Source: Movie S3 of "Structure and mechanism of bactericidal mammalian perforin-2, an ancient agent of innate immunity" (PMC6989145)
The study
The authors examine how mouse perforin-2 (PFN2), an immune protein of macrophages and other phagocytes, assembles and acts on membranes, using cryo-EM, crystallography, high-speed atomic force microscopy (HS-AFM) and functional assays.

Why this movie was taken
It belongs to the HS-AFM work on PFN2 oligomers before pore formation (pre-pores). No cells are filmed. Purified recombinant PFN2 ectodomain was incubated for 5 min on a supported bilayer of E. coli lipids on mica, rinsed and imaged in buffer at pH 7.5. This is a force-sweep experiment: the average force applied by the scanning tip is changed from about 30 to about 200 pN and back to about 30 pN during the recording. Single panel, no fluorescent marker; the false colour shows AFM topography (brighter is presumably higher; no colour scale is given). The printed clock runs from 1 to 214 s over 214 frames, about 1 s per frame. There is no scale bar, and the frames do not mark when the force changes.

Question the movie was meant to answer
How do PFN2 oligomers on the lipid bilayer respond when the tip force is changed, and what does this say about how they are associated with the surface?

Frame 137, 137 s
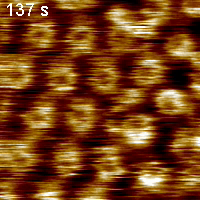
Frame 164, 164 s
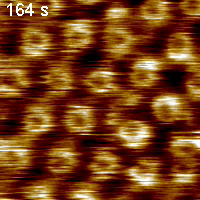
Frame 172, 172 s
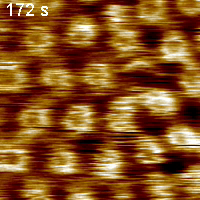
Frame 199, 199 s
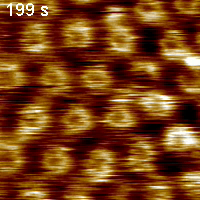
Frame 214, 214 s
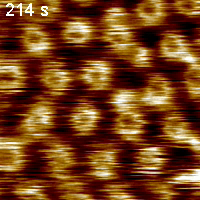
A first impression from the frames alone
Neighbouring rings switch together between a few recurring packings. Seen: the arrangement changes at 165-167 s, 171-172 s, flickers at 173-178 s and changes again at 201-202 s, then persists. In the last switch two adjacent tall rings shift in the same direction by a fraction of a spacing and both become lower relative to neighbours, while the gap between them closes. Inference: caged pre-pores may move as a cooperative string through a bistable defect, as in dense glassy or colloidal layers.

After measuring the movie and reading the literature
Packed protein rings flip between two arrangements
In one AFM recording, a single poorly packed patch of immune-protein rings went back and forth between the same two arrangements, several rings shifting together; whether heat or the scanning probe drives the flips is untested.

The cause of this behaviour cannot be tested with what was deposited: one patch, one scan rate, no second post-sweep force. What can be tested is whether the switching is real.

Perforin-2 pre-pores lie on a bilayer as packed rings. A hard-pressed tip sweeps them away and they refill, leaving a disordered patch on the right with dark gaps and bright rings. Clustering the patch blindly gives three packings: A1 to 166 s; B at 167-171, 173-174 and 202-214 s; A2 at 172 and 175-201 s. A version that tolerates image shifts gives the same groups, moving only frame 194 to B. Thus one patch made four whole-frame switches between A2 and B, plus two visits to B lasting part of a frame. The ordered lattice before the sweep made none.

The move is collective. From A2 to B the two bright rings go up the image together by roughly 0.4 of a spacing, while two neighbours move right or down. That is a small swirl rather than a single string. Two left-hand rings step the same way in four of four switches, though others do not.

Several results narrow the original account. Only the lower bright ring dims, and comparison rings dim too. The gap between the pair does not close, and dark area rises. The left half is not perfectly still: it shifts at 166/167 and by a few pixels at 171/172. After shift tolerance it no longer follows A2 and B, apart from a slight preference, 0.83 against 0.78.

Is it the tip? Both brief visits, in frames 177 and 194, occupy scan rows 98-138, over the bright rings, and the lower ring is seen twice. Synthetic splices show that the fit locates such boundaries well. But 8 of 60 random placements also landed there, so two matching events are only suggestive. The lasting switches show no single fixed row. I lean slightly towards tip-assisted crossing between real packings; thermal crossing remains open.

The source paper reports recovery by diffusion only, and its last force-sweep panel, at 142 s, precedes the switching. Fig. 5 and the supplement do not cover it. The other three movies cannot test it. Back-and-forth cooperative defect motion is known in colloids. What remains new is one example in a perforin-2 layer.

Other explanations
1. Purely thermal cooperative switching, tip passive: about 35%. For: lasting switches fall between passes, unequal dwells (1, 2, 4-5, 27 s, at least 13 s), return to an earlier packing. Against: within-frame changes lie over the tall rings; 4 whole-frame switches are too few for kinetics.
2. Mechanical settling or drift of a strained patch, with the whole field shifting by a few pixels: about 10%. For: A1 never returns; left rings shift at 166/167 and by about 4 px at 171/172. Against: after shift tolerance the defect still alternates B-A2-B-A2-B and the left does not.
3. Scanner, flattening or double-image artefact: about 5%. For: T2 imaged twice in 177 and 194. Against: lasting packings persist up to 27 s and ring displacements differ in direction.

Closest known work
PMC9799019 (opened, passages) is the nearest: vacancies in dense 2D colloidal crystals hop back and forth (return probability up to 0.83), with cooperative rearranging regions and occasional micro-strings. Same: reversible collective shifts at a defect. Differs: micron particles over days without a probe. Left as new: one instance in a membrane-bound protein ring layer at about 1 s resolution, under an AFM tip.
PMC9418332 (opened, passages): perforin-2 pre-pore lattices on membrane by faster HS-AFM; lateral diffusion, ring opening at low pH. Same system; no packing switching in the passages read.
PMC9268156 (search abstract only): DNA origami lattice rearrangement on a bilayer by HS-AFM; designed tiles, no two-state switching in the abstract.
PMC6989145 (source; opened in passages).

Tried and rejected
Whole-field shift as the full cause: rejected by shift-tolerant clustering, though small field shifts are real. Lower height of both tall rings: not supported. Closing gap: not supported. Scan-phase locking of the brief visits: suggestive but not significant at n = 2. Slow-scan direction: sweep onset in frames 52-53 looks top-to-bottom, drift jump uninformative, parsimony 18 vs 16 indecisive. Patch correlation for T1/T2 displacement matched poorly (r about 0.77), so a ring detector was used. Literature searches for membrane-protein defect or glass-like dynamics found no direct match.

